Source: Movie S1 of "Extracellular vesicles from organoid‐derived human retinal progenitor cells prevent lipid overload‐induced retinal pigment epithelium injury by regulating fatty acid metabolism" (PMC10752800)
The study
The authors collect extracellular vesicles (EVs) released by human retinal progenitor cells, which are isolated from retinal organoids grown from embryonic stem cells. They compare the protein content of these EVs with that of embryonic stem cell EVs, and test both on ARPE-19 cells, a human retinal pigment epithelium line, overloaded with the fatty acid oleic acid.

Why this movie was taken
It accompanies the imaging of retinal progenitor EVs given to oleic acid-treated ARPE-19 cells (250 µM for 24 h in the study, washed out before EVs are added). Red/orange is PKH26, a membrane dye used to label the EVs beforehand; green is MitoTracker Green, used to stain the cells' mitochondria. Single panel, confocal microscope. The related still images are from 24 h with EVs; the movie is probably from the same time. Frame interval and scale are not given, and the text does not say whether it is a time-lapse; shifts between the first and last frames suggest live imaging.

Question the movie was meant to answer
Where are the labelled EVs relative to the cells' mitochondria, and how do the two behave?

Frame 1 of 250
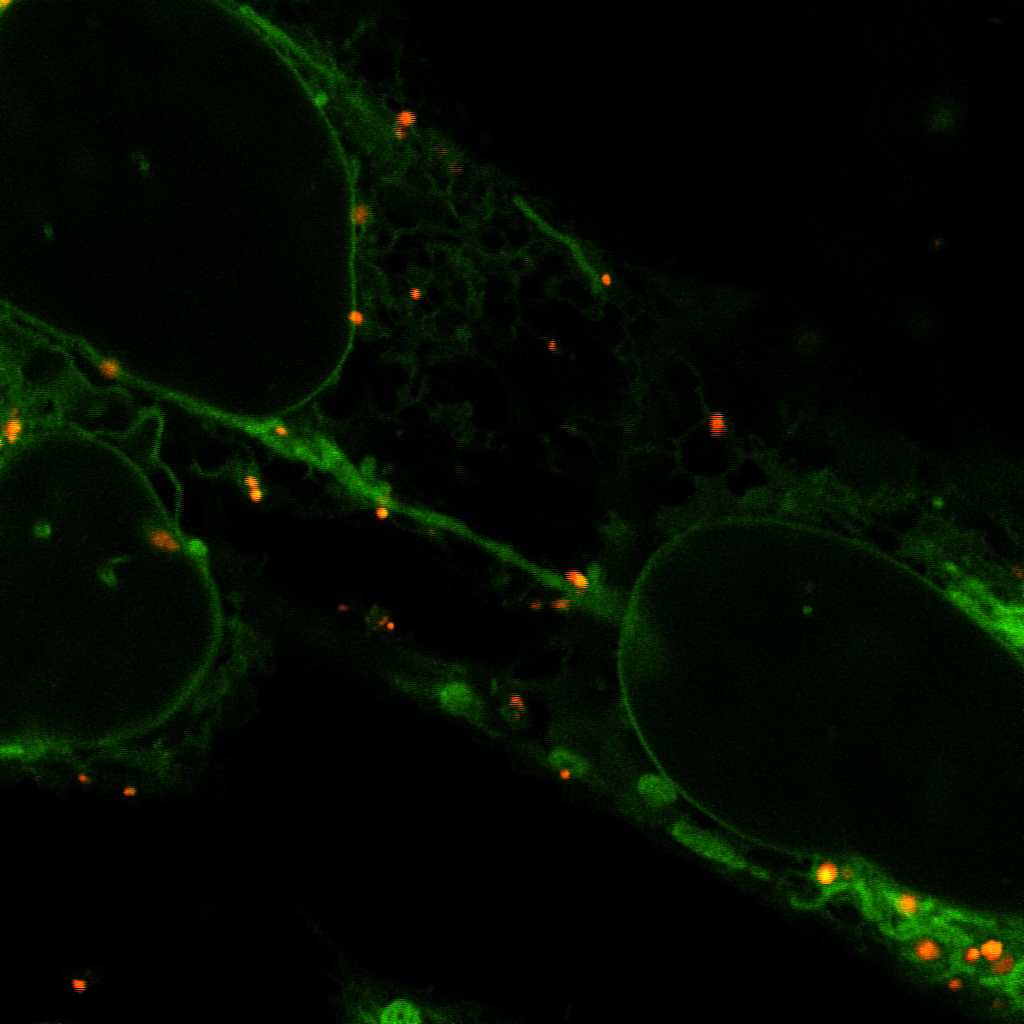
These are ARPE-19 retinal pigment epithelium cells, which normally burn fatty acids in their mitochondria and store the excess in lipid droplets. Here they were overloaded with oleic acid, then given EVs from retinal progenitors. In other cells, EVs are mostly endocytosed and carried along microtubules through endosomes to lysosomes, sometimes touching mitochondria or ER on the way. The movie asks where this cargo sits and whether it moves with the mitochondria.

Three large nuclei exclude most of the MitoTracker Green. The dye also faintly marks their envelopes and a fine polygonal mesh that looks like ER, so not everything it stains is mitochondrial. The likeliest mitochondria are the brighter rods and threads, crowded beside the nuclei and in strands between them. Some bodies are rounded, possibly swollen by lipid stress, though without an untreated control that is a guess. Round unstained gaps in the mesh could be lipid droplets.

PKH26 already lies among the cells' organelles, so uptake has probably occurred. Its puncta gather in the mitochondria-rich cytoplasm beside one nucleus, touch nuclear rims, and one abuts the end of a rod-shaped mitochondrion. Many look too large for single EVs and are probably EV-loaded endosomes or lysosomes, or dye aggregates. Overlap in one optical plane shows proximity, not fusion, and motion cannot yet be judged.

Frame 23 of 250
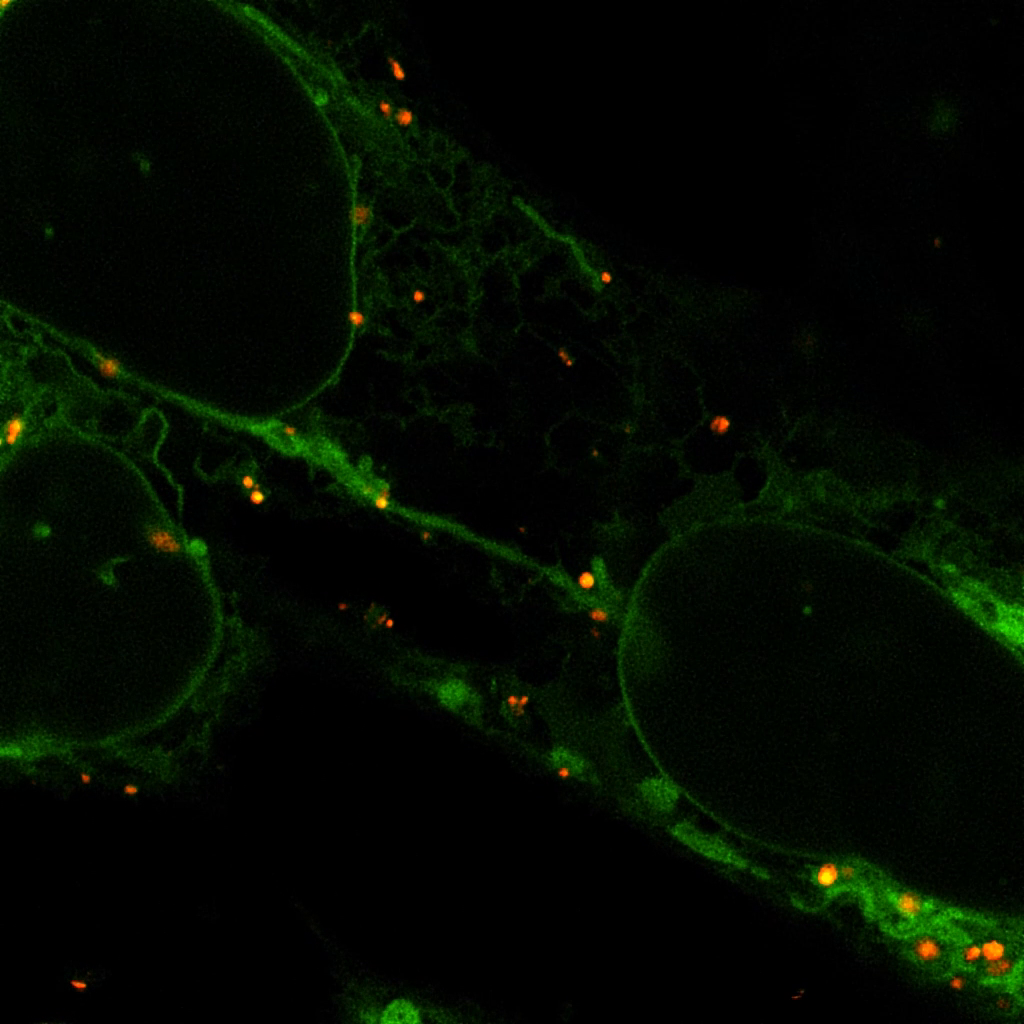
The cell is moving some of the PKH26 cargo while most of it stays put, so this is live imaging, and the cargo is not simply locked to the mitochondria. Beside the mitochondria-rich strand, a small elongated group of puncta creeps toward the neighbouring nucleus, and its larger neighbour shifts less. In the sparse cytoplasm between these nuclei, another carrier sits at the tip of a faint ER-like thread. It drifts about two of its own widths away from the thread's base, comes to look double, and the thread stays joined to it, which suggests that cargo and ER are attached. Near the cell's upper edge, an elongated body emerges beside a bright punctum and draws away from it, either by splitting or by entering the focal plane. Directed steps like these fit endosomes or lysosomes hauled along microtubules, though no microtubules are labelled.

The punctum at the rod-shaped mitochondrion's tip keeps its contact, and those on the nuclear rims barely move, so some could be tethered or merely confined. The rod itself holds its shape, and no mitochondrial fission or fusion is evident. The faint ER-like mesh, by contrast, remodels, as ER does in living cells.

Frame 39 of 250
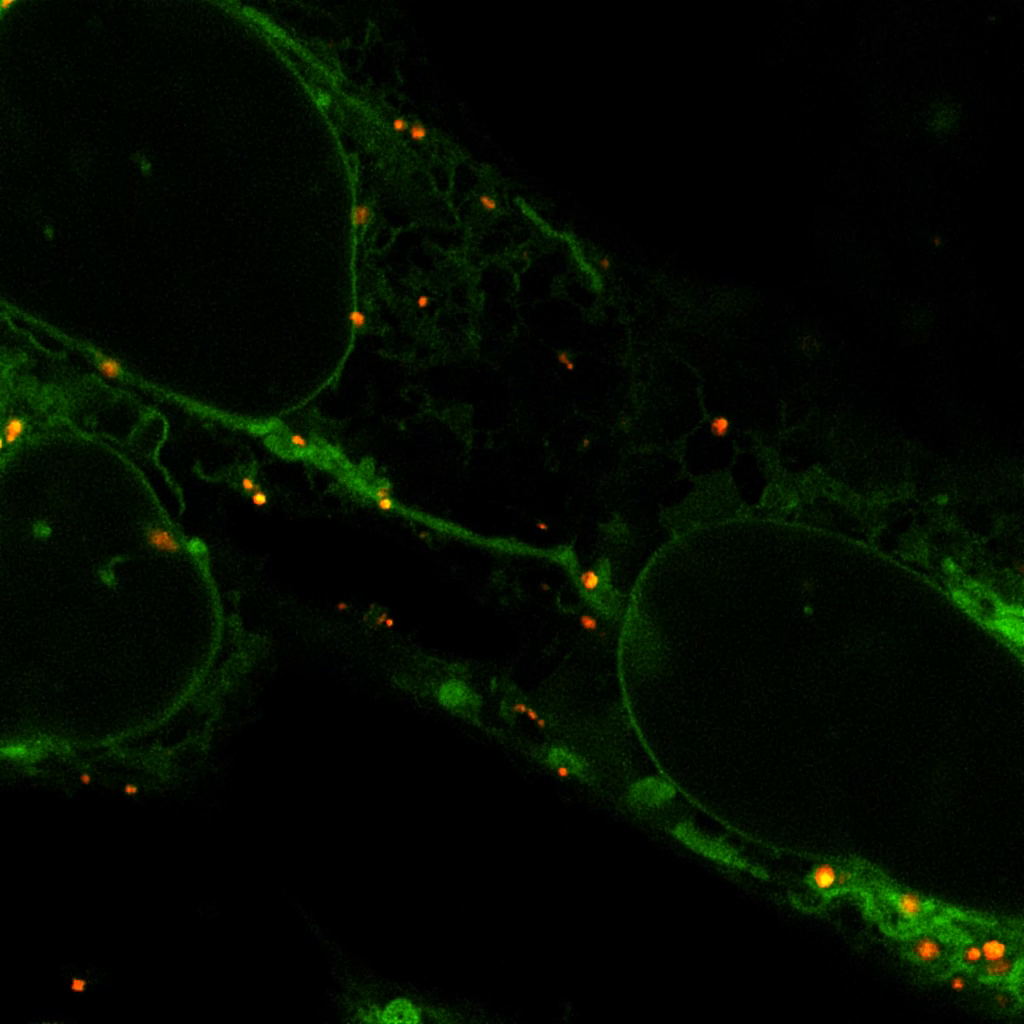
The cell sends one PKH26-labelled carrier on a long run while most of its other cargo barely moves, which fits stop-and-go motor transport better than diffusion. The elongated body that had drawn away near the cell's upper edge turns back, passes the pair of puncta there, and makes its longest jump in a single scan, over half the length of the rod-shaped mitochondrion. It then continues more slowly to near the closer end of the rod. Its identity across that jump rests on its elongated shape. Such a reversal could come from dynein and kinesin on one endosome or lysosome, though neither is labelled.

At the rod's far end, the punctum dims and edges about two of its widths back along the rod and outward, while the rod stays put, so the contact I described earlier has loosened. In the thin process below the strand, a compact cluster strings out into a row along the edge of a MitoTracker-free gap, suggesting several linked or neighbouring vesicles rather than one body. The mitochondria-rich strand bends sharply near the neighbouring nucleus, yet the large punctum beside that bend hardly shifts, so the two need not move together. I see no PKH26 spreading into mitochondria.

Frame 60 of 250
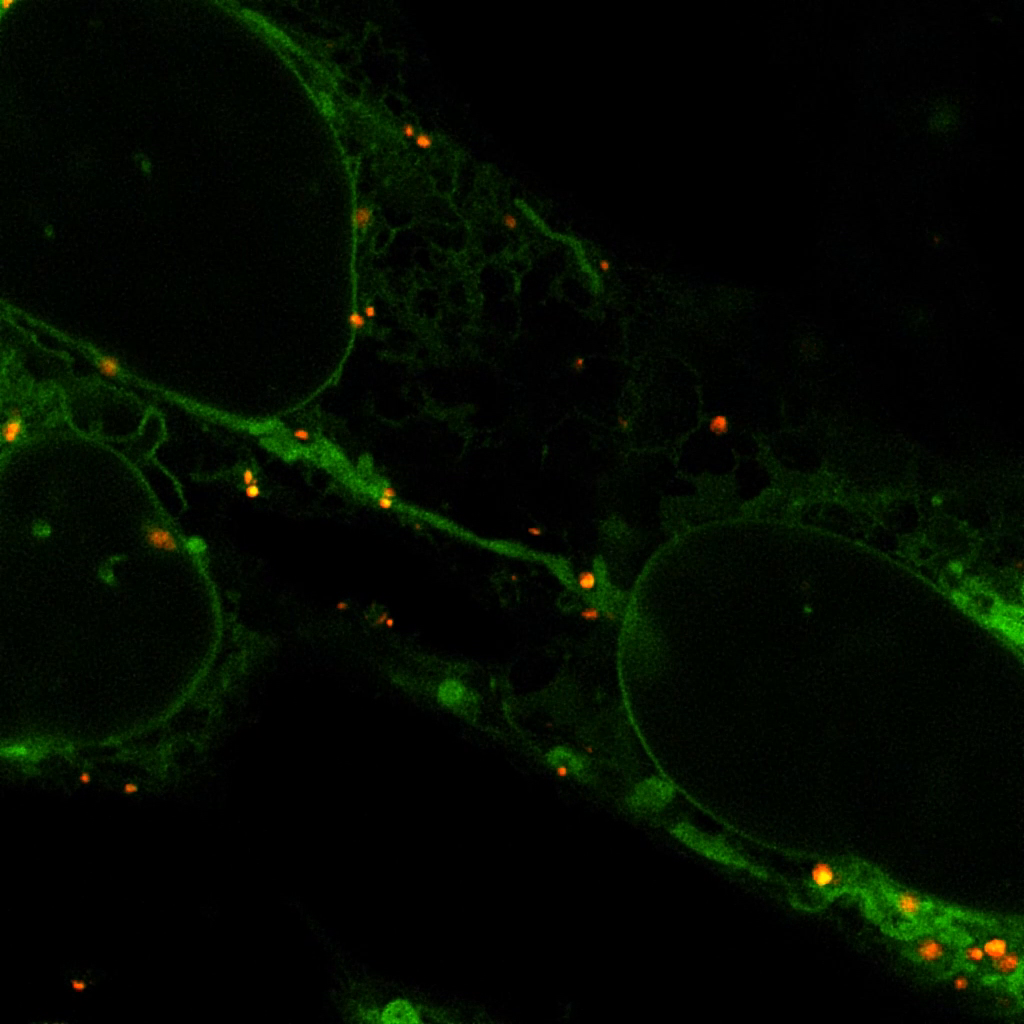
The cell keeps shuttling a minority of its PKH26 cargo while the mitochondria largely hold position, so carriers meet mitochondria without being carried by them. In the thin process, the row of vesicles draws together and slides as an elongated group toward the next rounded body. The MitoTracker-free gap beside it shrinks and reopens as it passes, so the cargo may be riding on a vacuole or pushing through loose cytoplasm. The group then thins and almost vanishes, more likely by leaving the focal plane than by releasing its dye. The carrier at the cell's upper edge creeps up beside the near end of the rod-shaped mitochondrion, which does not respond.

At the rod's far end the punctum brightens again, so much of its dimming was probably a focus change. It nevertheless stays displaced from where it first touched the tip, so the loosening of that contact was real. A new punctum appears beside the one on the nuclear rim; it could be the one lost from the nearby cytoplasm, but no continuous path links them. The bent strand straightens while its large punctum stays nearly still, perhaps because that punctum is anchored separately.

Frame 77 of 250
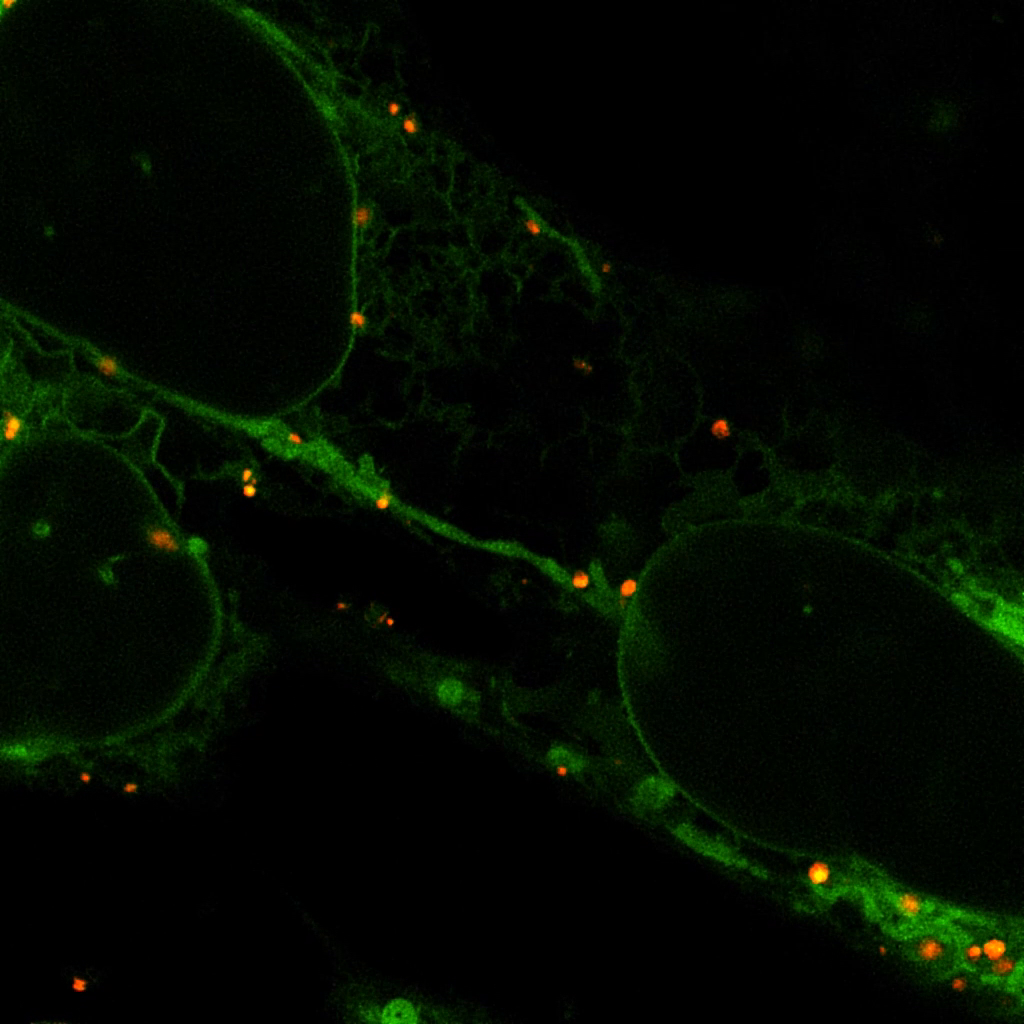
The cell brings two PKH26 carriers into closer register with its organelles, each moving independently of them. The carrier that had crept beside the near end of the rod-shaped mitochondrion slides onto the rod and now overlaps it, while the rod keeps its place and shape. This could be a docking contact, or simply a track running over the mitochondrion.

Near the strand's end, a carrier brightens as it draws closer to its large neighbour, then continues to the neighbouring nucleus's rim. The large punctum shifts only slightly, so motors probably pull some vesicles past others that are anchored. The pair at the cell's upper edge steps away from the rod together late in the interval. The ER-like mesh around it shifts the same way by less, so a local movement of the cell's edge may carry both.

On the other nuclear rim, the newcomer draws close, backs away and fades without visibly merging. Two puncta on the strand become one, by fusion, overlap or loss of focus. In the thin process, streaks reappear farther along, then fade again, consistent with my focal-plane reading.

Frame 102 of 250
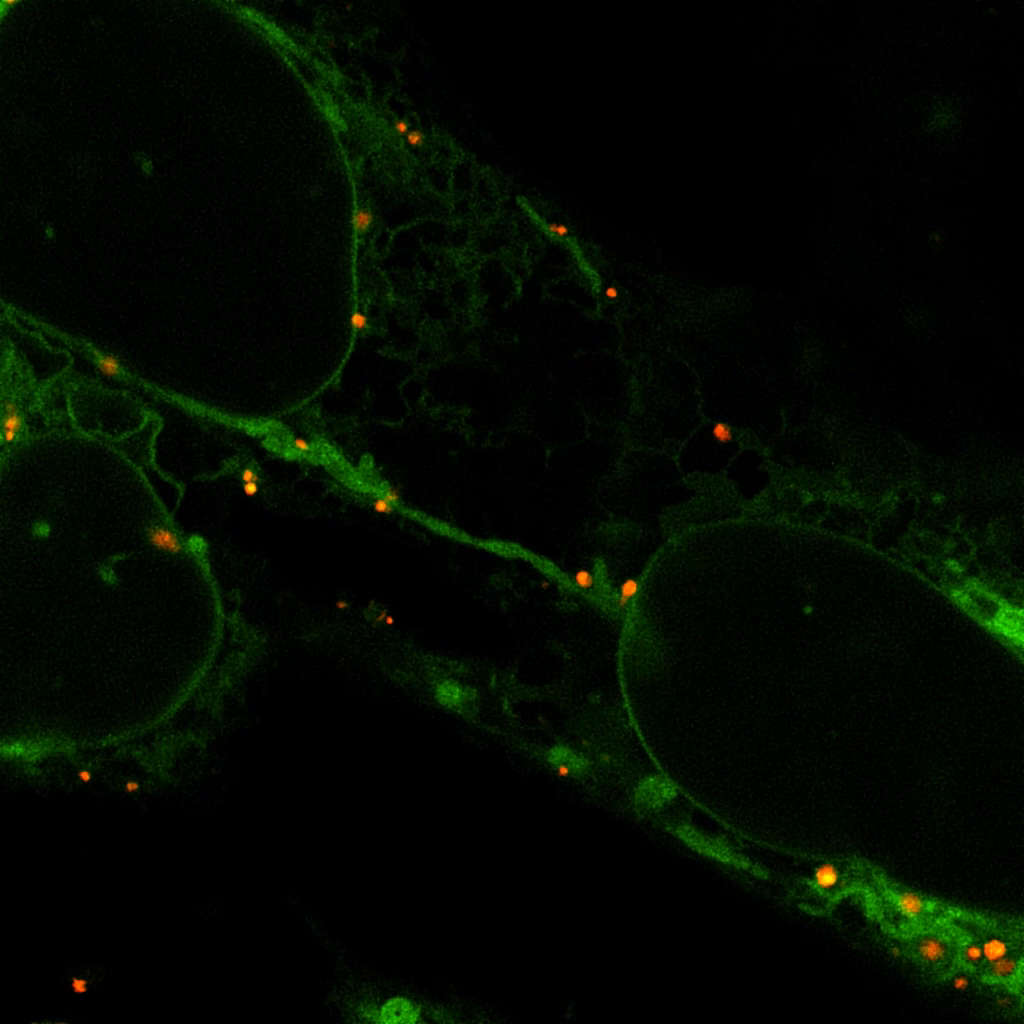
The cell moves one PKH26 carrier along the rod-shaped mitochondrion rather than holding it at one spot. Early in the interval the carrier slides from near one end toward the rod's middle, then stops there and looks double, while the rod keeps its place and shape. This weakens fixed docking and favours a track beside or over the mitochondrion, although the pause, which lasts several scans, could still be a brief contact.

At the same time the displaced punctum near the rod's far end brightens and slides back past the tip, so that contact is lost and regained. The pair at the upper edge reverses its last step and stalls, and the large punctum in the mesh dips toward the neighbouring nucleus along the wall of a gap and returns. The nuclei do not shift, so stage drift is excluded. The directions differ between places, so local cytoplasmic movement or separate tracks are likelier than one common pull.

In the sparse cytoplasm between the nuclei, the carrier that had looked double vanishes between scans, probably by leaving focus. Beside the first nuclear rim, a small carrier reappears, moves away and fades. On the strand, a second body emerges beside a single punctum, by separation or refocusing, making the fusion I considered earlier less likely if these are the same pair. The ER-like mesh keeps remodelling, with no visible PKH26 transfer to mitochondria.

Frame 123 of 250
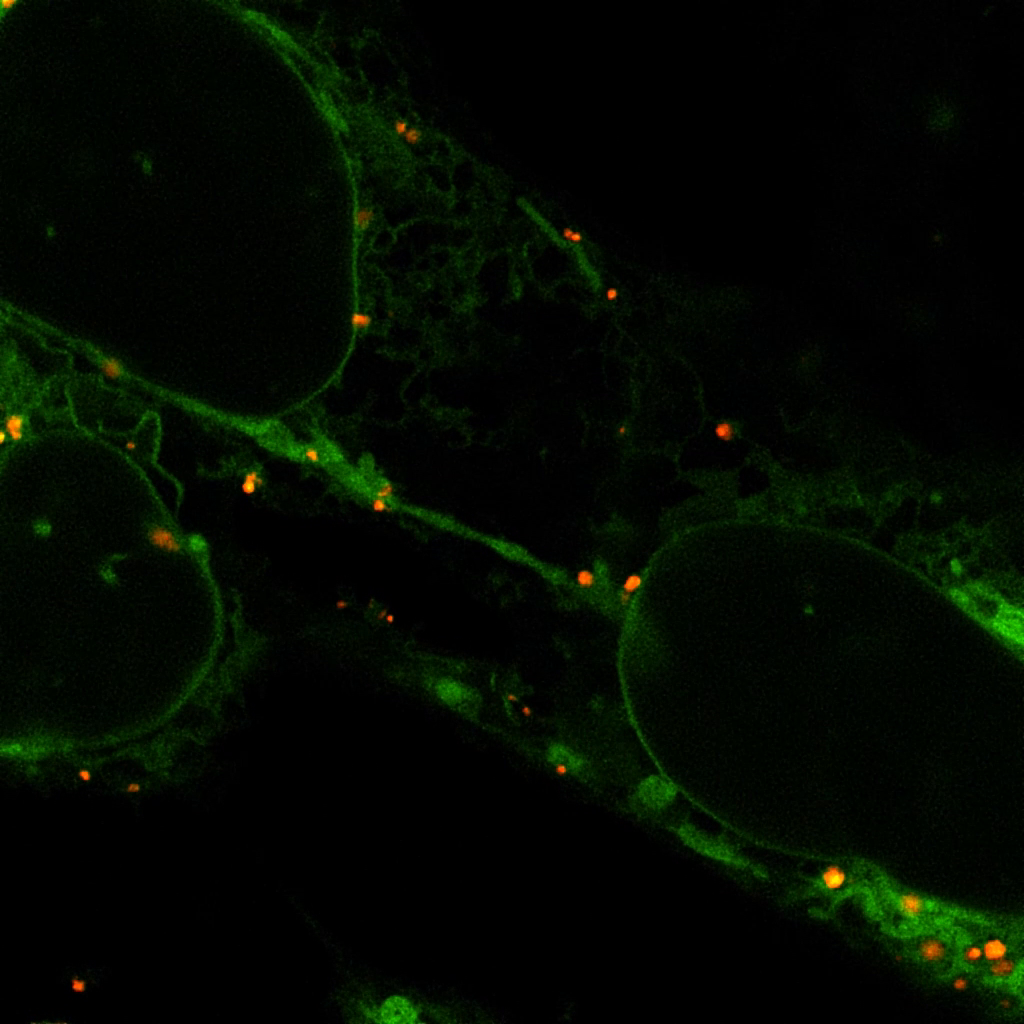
The cell holds most of its PKH26 cargo in place and moves a few vesicles in short steps. The doubled carrier on the rod-shaped mitochondrion stays paused near the middle for most of the interval, then steps on toward the far end. That weakens lasting docking and fits an intermittently used track beside the rod. The rod was already bent here before the carrier arrived and is no more sharply bent now, so nothing shows the carrier pulling on it.

The large punctum in the mesh slides toward the neighbouring nucleus along the wall of a round gap, then returns almost to its start. ER-like tubules stay joined to it throughout, so the ER itself is a likely tether. In human cultured cells, a protein that ties endolysosomes to ER makes them less motile (PMC8316374). At the upper edge the pair again steps away from the rod and comes back, with the ER-like mesh around it shifting the same way as it leaves.

On the mitochondria-rich strand, a punctum creeps lengthwise toward the pair farther along, whose two bodies remain distinguishable, further weakening the fusion reading. A faint carrier reappears beside the first nuclear rim, and the rim punctum then looks elongated. This is contact or overlap, not demonstrated merging. Small puncta also appear late in the thin process and mesh, probably entering focus. PKH26 still does not visibly spread into mitochondria.

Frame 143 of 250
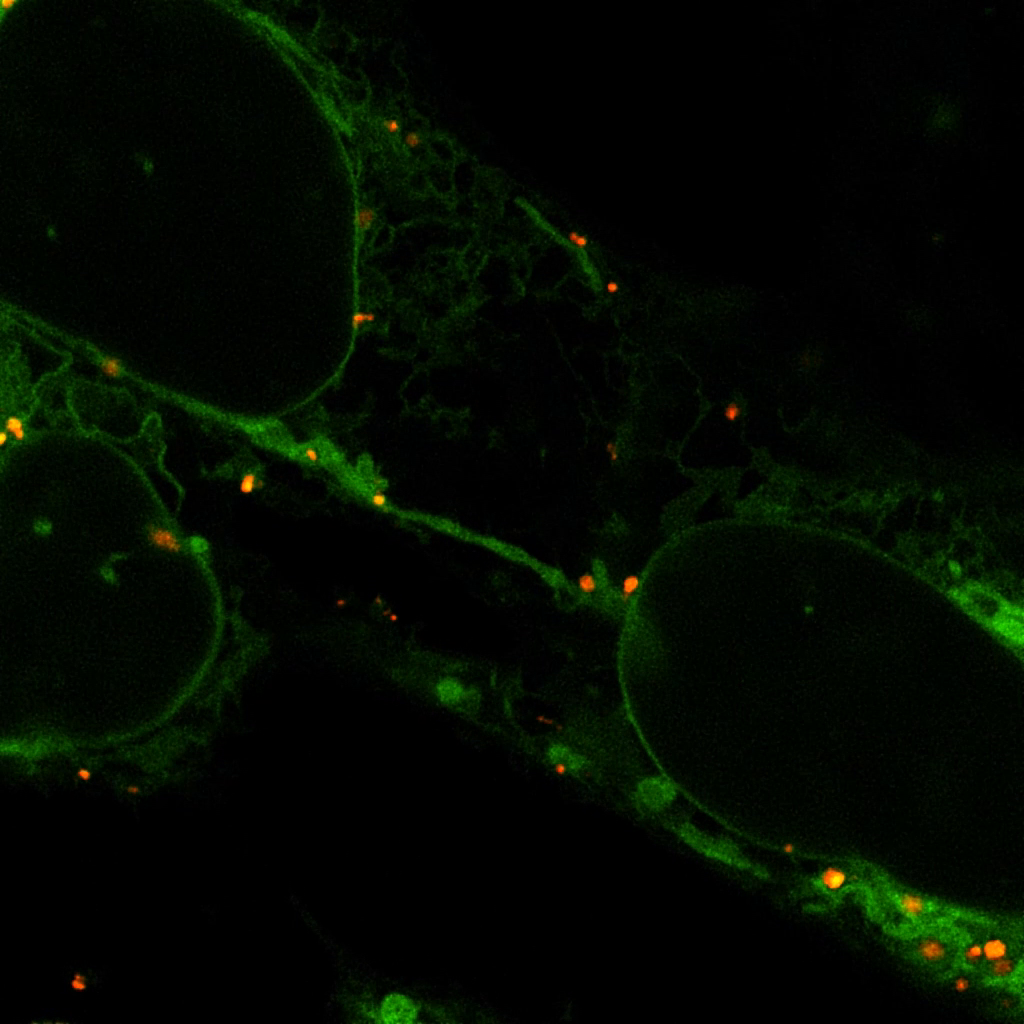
The cell sends one small PKH26 carrier on a directed run beneath the neighbouring nucleus while most cargo stays parked. The carrier emerges in the thin margin beside the crowded mitochondria, reaches a large stationary PKH26 body, appears on its other side and ends on the nuclear rim, covering several of its own widths in each successive scan. It passes the large body without visibly merging. Such persistence fits a motor on a track, though neither is labelled.

The large punctum in the mesh holds nearly still for most of the interval, then steps away from the neighbouring nucleus and dims. The ER-like tubules on either side lengthen with it, and the gap beneath changes from rounded to three-cornered, so cargo and ER appear to move as a unit. An oil droplet would be expected to stay round, so this gap is more likely cytoplasm between tubules.

The pair along the upper edge draws apart. The doubled carrier creeps only slightly along the rod-shaped mitochondrion. Beside the first nuclear rim, a second carrier stands clear of the rim punctum, then disappears while that punctum stays elongated; contact, overlap or loss of focus could explain it. The strand's pair again becomes one visible body, reopening fusion as a possibility without proving it. In the thin process, a doublet crosses a MitoTracker-free gap toward the next rounded body.

